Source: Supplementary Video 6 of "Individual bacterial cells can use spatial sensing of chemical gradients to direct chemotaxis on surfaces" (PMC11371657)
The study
The authors use microfluidics, cell tracking and a fluorescent reporter to ask how surface-attached P. aeruginosa, which crawl by extending and retracting type IV pili (twitching), sense chemical gradients.

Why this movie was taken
It is one of 16 fields of view from alternating-gradient experiments. Cells are PAO1 ΔpilT expressing PilT-YFP, a fusion of the pilus retraction motor (grey/white, epifluorescence, 63x oil objective). Two media meet side by side in a Y-shaped channel, one with 2 mM succinate (an attractant) and one without; the gradient direction is switched by 180° during the recording. In this movie false-colour blue is a dye marking the medium WITHOUT succinate; the arrow at the bottom points towards higher succinate. Flow runs from top to bottom. Fluorescence images were taken about every 2.5 min; the printed clock runs from 0 to 50 min. The movie includes pauses, and labels may mark cells the authors scored. No scale bar; a cell is about 0.9 µm wide.

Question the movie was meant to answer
What happens to the distribution of PilT-YFP inside stationary cells, and to their movement, when the gradient changes direction?

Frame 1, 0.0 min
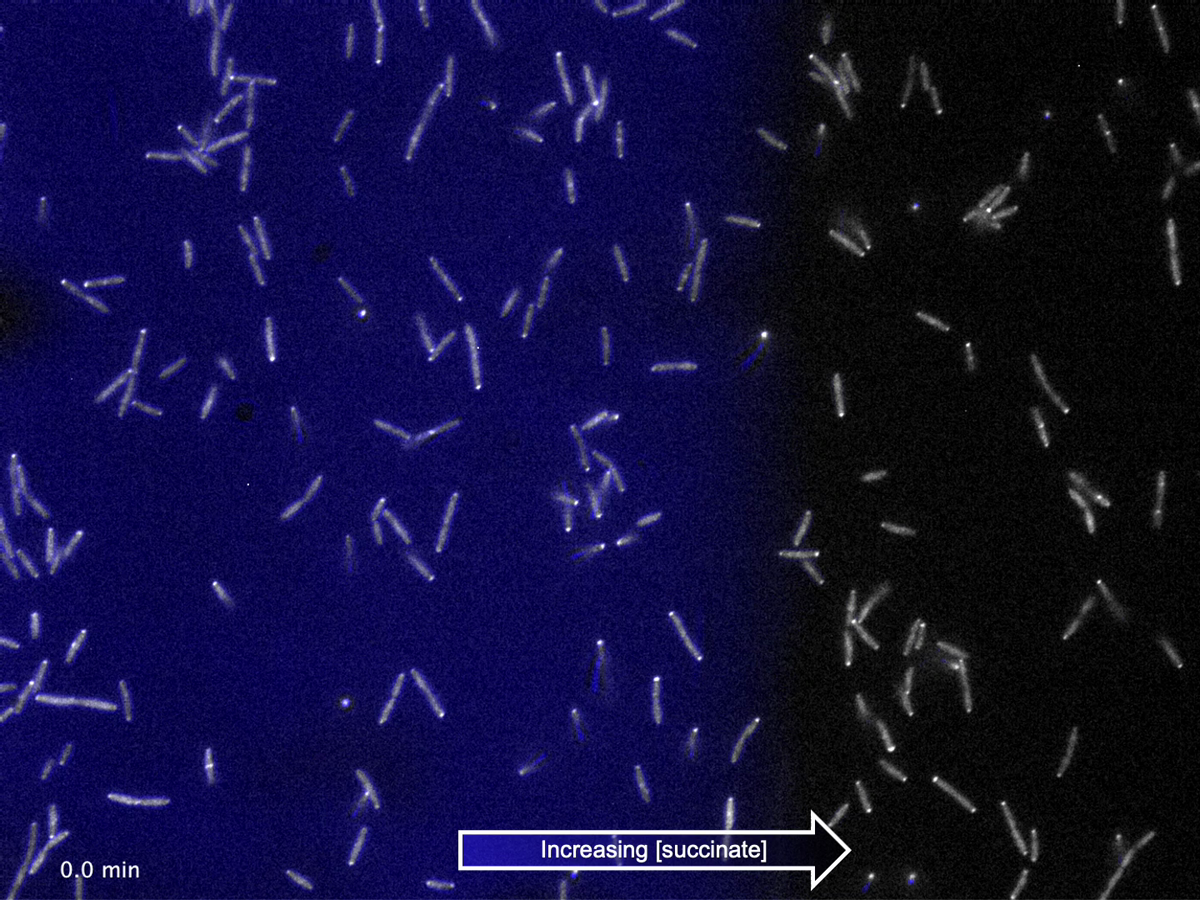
These are surface-attached *P. aeruginosa*, rod-shaped cells that crawl by twitching: type IV pili extend from a pole, grip the surface and are pulled back in, dragging the cell toward that pole. From other work, the ATPase PilB drives extension and PilT drives retraction, and the Pil-Chp sensory system helps decide which pole is active. PilT-YFP is the only PilT here, so its bright polar spots mark where the retraction motor gathers, though not whether a pilus is pulling.

The dye marks succinate-free medium, and its edge places the steepest gradient in a narrow band between the streams; cells deep in either stream probably sense little difference. Switching the gradient tests whether stationary cells move PilT to the other pole and whether movement follows.

At time zero, PilT is already polarised in many cells, with one pole clearly brighter; others have spots at both poles or mostly diffuse signal. Bright poles point in various directions, with no obvious common bias toward succinate, and many rods lie closer to the flow axis than to the gradient, which would shrink the difference between their poles. Some cells blur at one end, probably tilting off the glass. Mid-cell spots may be division sites or touching neighbours' poles. Movement cannot be judged yet.

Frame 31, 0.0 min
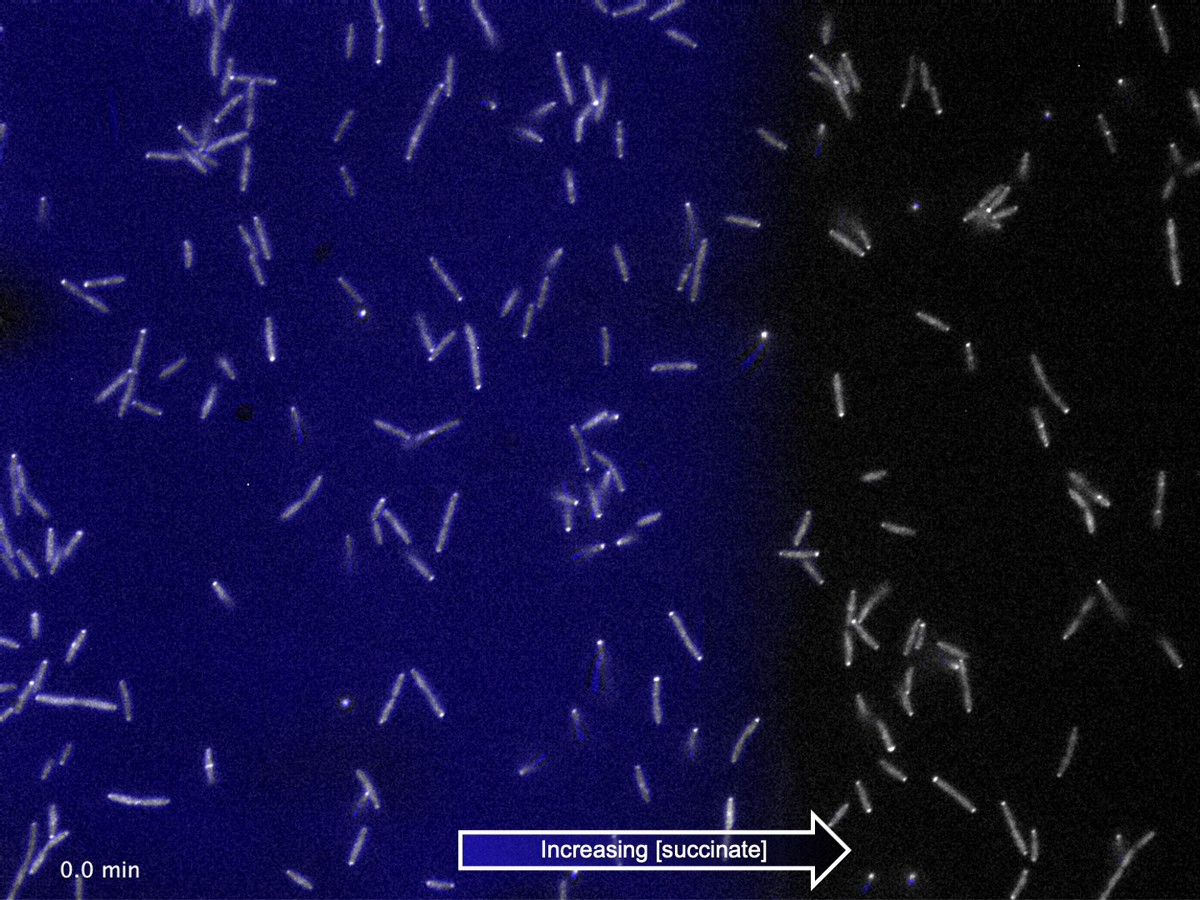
The cells have had no time to act: the clock still reads 0.0 min, and every rod and every PilT-YFP spot is exactly where it was. This is the opening image held on screen, so the stillness says nothing about whether these bacteria are twitching or how stable their PilT polarity is.

It therefore remains the baseline for the first gradient direction. A PilT spot that later leaves one pole and builds at the other in a cell that stays put would be evidence of a polarity switch. One image also cannot tell a cell that has settled its polarity from one caught between switches, so the strongly one-sided cells should not yet be read as committed to a direction.

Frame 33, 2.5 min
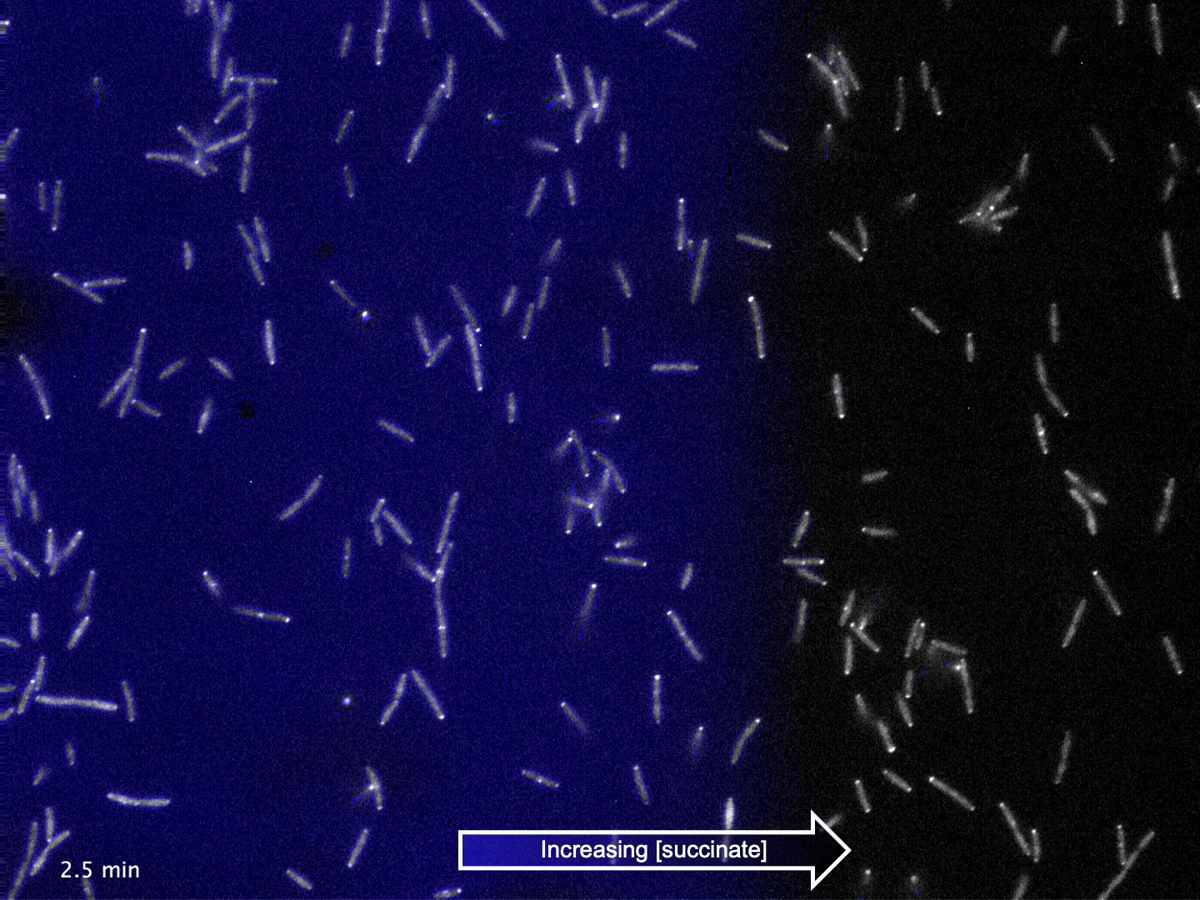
The population is now active but slow. Most rods have stayed put or shifted by a fraction of a cell length, as expected for twitching, in which pili tug intermittently and opposing pulls can hold a cell still. On the succinate-poor side, one rod advanced about half a cell length with its bright PilT pole leading, which suggests retraction at that pole. Its path also runs partly downstream, so flow may have helped.

Near the stream boundary, a cell attached by one bright pole and tilted away from the glass now lies flat, showing spots at both poles. The second spot may simply have come into focus, so this is not evidence of PilT relocation. Other rods have appeared or vanished, through crawling, attachment or detachment that a 2.5-min gap cannot separate.

The gradient has not switched, and most traceable stationary cells keep their brighter pole. PilT polarity therefore often lasts minutes, with no clear collective drift toward succinate yet.

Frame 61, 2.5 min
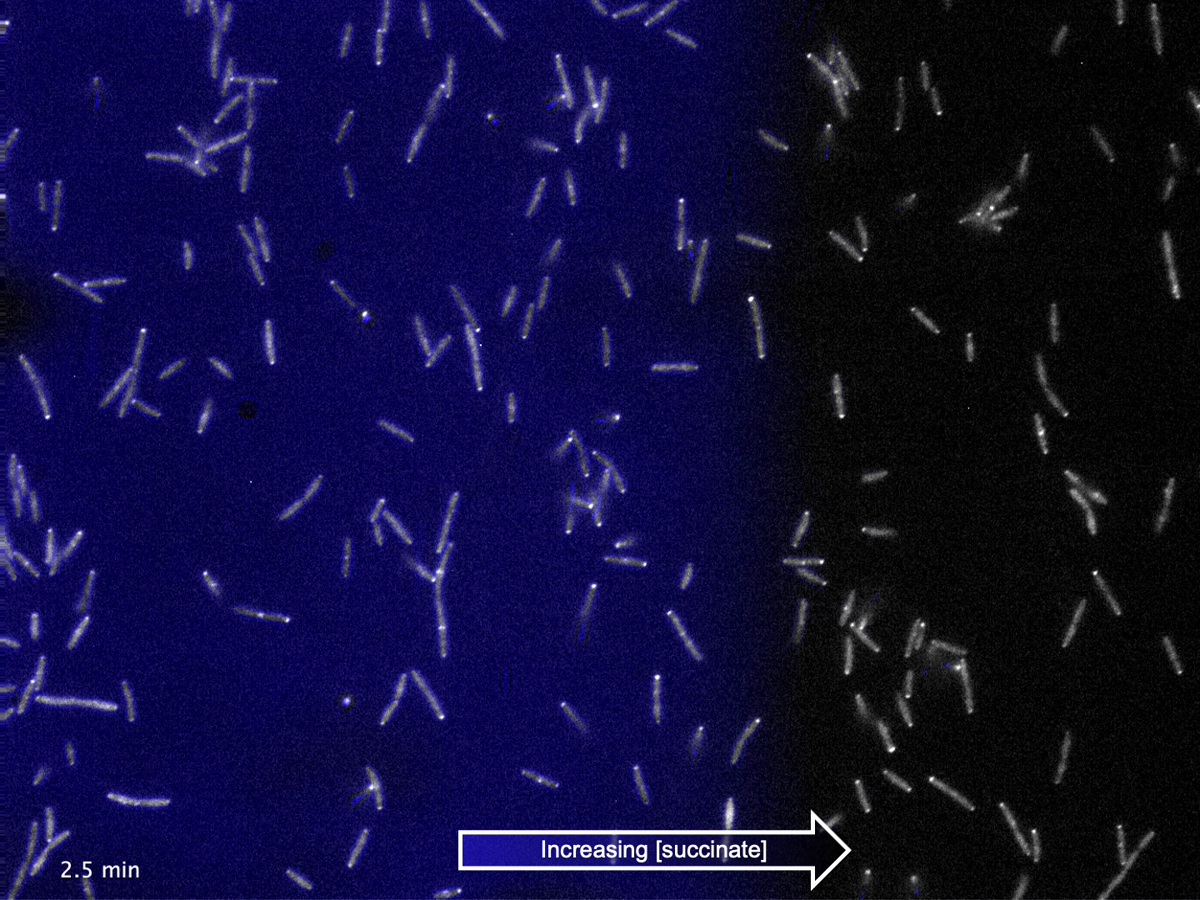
The bacteria have had no further time to act: the clock still reads 2.5 min, and every rod and PilT-YFP spot stays where it was. The same image is being held, so this stillness is not evidence of stalled twitching or locked polarity.

One earlier statement needs softening. Most traceable stationary cells had the same brighter pole at 0 and 2.5 min, but two snapshots cannot show that PilT stayed there throughout. In other work, individual pili extend and retract within seconds, so many pulling cycles, and possibly a brief exchange of PilT between poles, could fall between images. What this recording can catch is a slower shift in polarity that persists across several time points. The succinate gradient still has its first orientation, so these cells remain part of the baseline before the switch.

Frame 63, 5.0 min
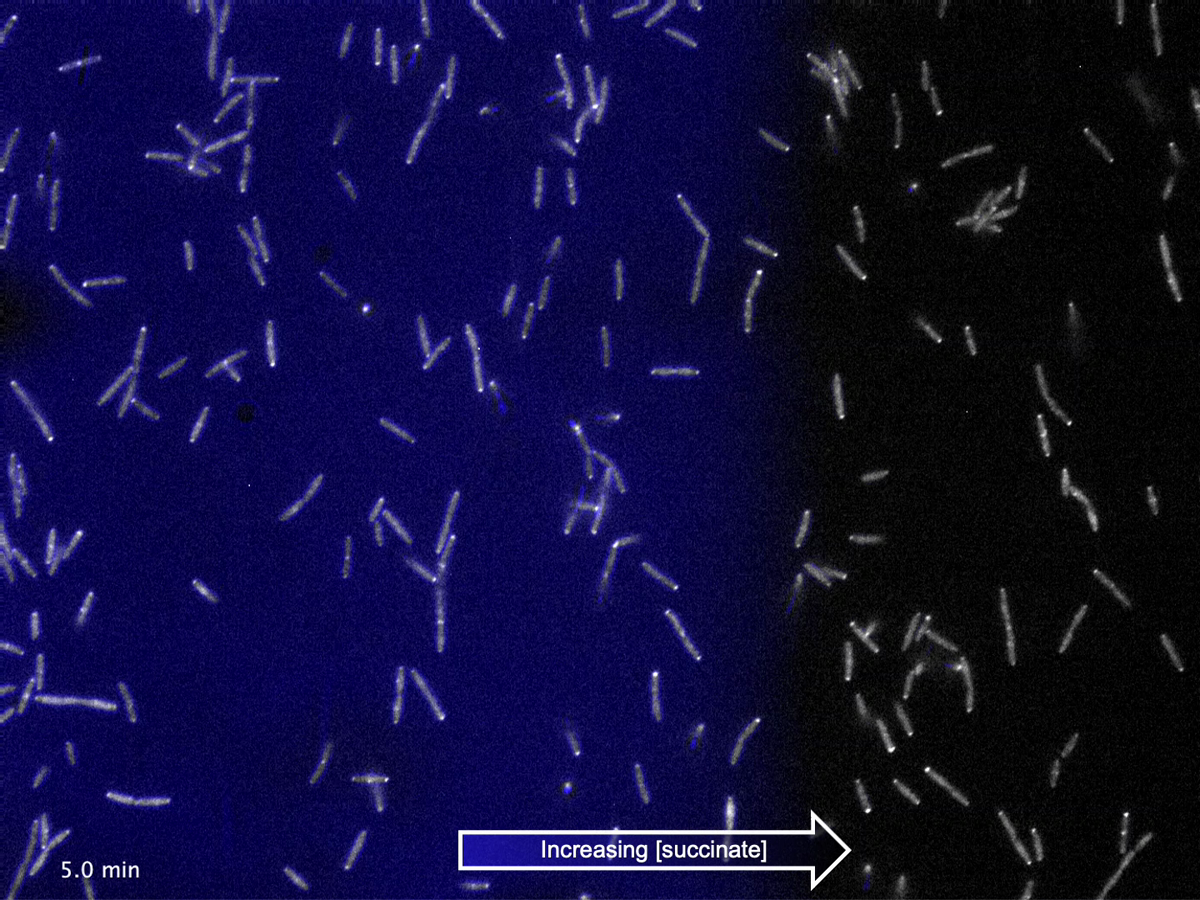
The bacteria are still crawling in fits and starts, and one now makes a better case for pilus-driven motion. Near the stream boundary, a rod with its brightest PilT spot at the upstream pole advanced almost half a cell length upstream, bright pole first. Flow cannot have carried it that way, so PilT-powered retraction at that pole is the likeliest cause. Its body is now kinked; perhaps the rear stayed stuck while the front was pulled, or the cell is close to dividing.

Just inside the succinate-rich stream, another rod slipped downstream behind its bright pole, where flow could have helped. These moves run mostly along the flow axis, so neither demonstrates chemotaxis.

Many stationary rods keep their brighter pole, so PilT asymmetry recurs across samples without visible displacement; opposing pili or adhesion may hold them. Further into the succinate side, one rod now looks like two angled segments, possibly separating daughters. The gradient has not switched.

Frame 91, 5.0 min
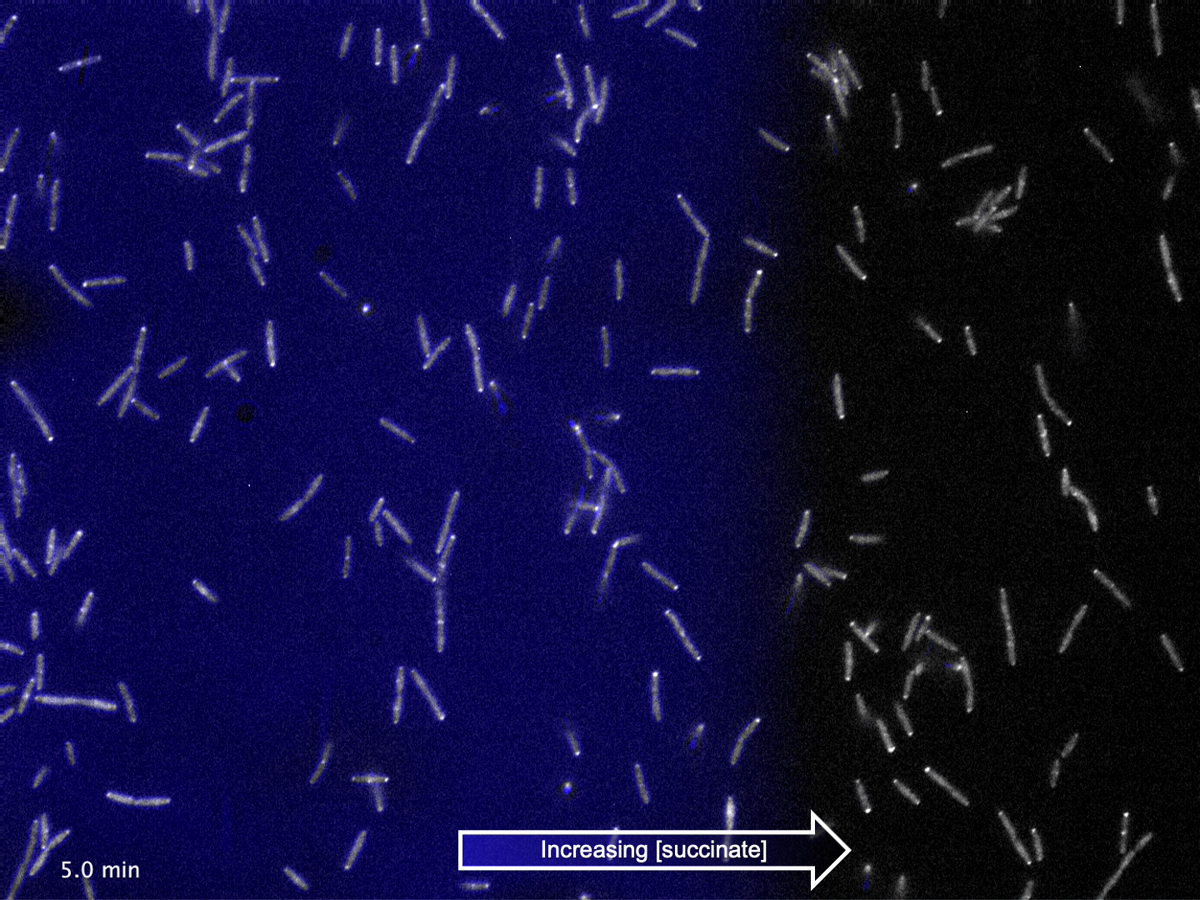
The bacteria have had no further time to act: the clock still reads 5.0 min, and every rod and PilT-YFP spot stays in place. The image is being held, so this stillness says nothing about pilus activity, and the gradient keeps its first direction.

One inference should be kept modest. A few rods moved with their bright PilT pole in front, including one against the flow, but many equally polarised rods stayed put. A bright pole therefore looks compatible with pulling from that end, but is not enough to produce movement; the cell also needs pili that grip, and probably weak opposition from its other pole and its adhesion to the glass.

Polarity in this baseline need not come from succinate either. Each division gives a daughter one old and one new pole, so some asymmetry may reflect cell history, another reason to look for change within the same cell after the switch.

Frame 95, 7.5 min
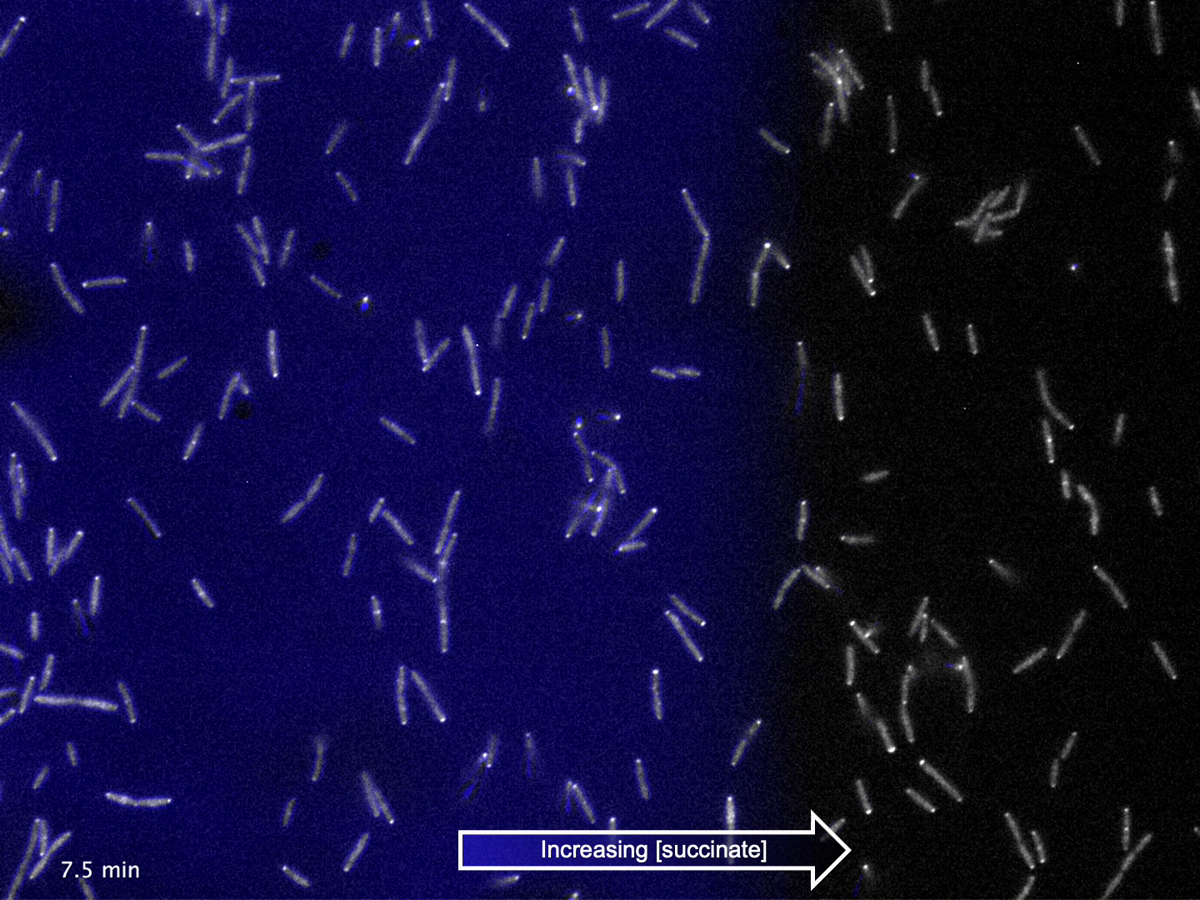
The bacteria are growing as well as crawling. On the succinate-poor side, a straight rod that had PilT at both ends now appears as two angled segments, most likely daughters separating, so some new poles and spots reflect division rather than sensing.

The kinked rod near the stream boundary has gone another half cell length upstream, its brightest PilT pole still in front. Repeating the move against flow strengthens the case for repeated retraction at that pole. Its neighbour shifted slightly toward succinate, also bright pole first, but the two now touch and it may have been nudged.

At the boundary, one nearly stationary rod has gone from a brighter downstream pole to a brighter upstream pole, with a mid-cell spot. This is a candidate PilT redistribution, though tilt or division could mimic it. Because the gradient has not switched, it suggests polarity can change without a reversal.

Elsewhere, tilted cells have settled flat and a long rod has vanished, probably detached.

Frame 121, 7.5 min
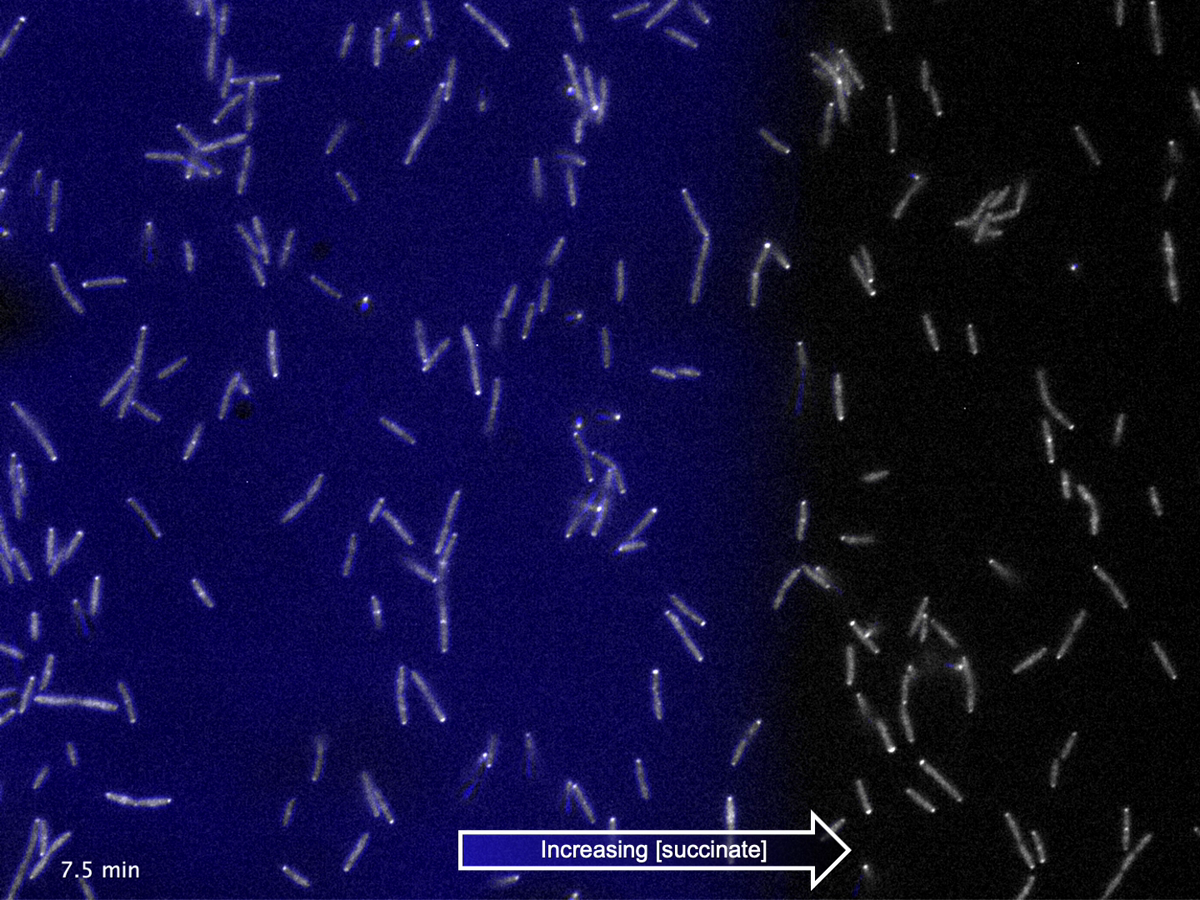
The bacteria have had no further time to act: the clock still reads 7.5 min, and every rod and PilT-YFP spot stays in place. The image is being held, so this stillness says nothing about twitching or polarity, and the gradient keeps its first direction.

The kinked rod's steps upstream do not require continuous work. It covered roughly 3 µm per 2.5-min interval, whereas in other work a pilus retracts at about 0.7 to 0.8 µm per second (PMC5385500). Several seconds of effective pulling could therefore explain each step, with the cell idle or held by opposing pili and adhesion for the rest. What the samples support is repeated net pulling toward the same PilT-bright pole. Likewise, the candidate polarity change at the boundary rests on one image, so it still has to be shown that the new bright pole persists.

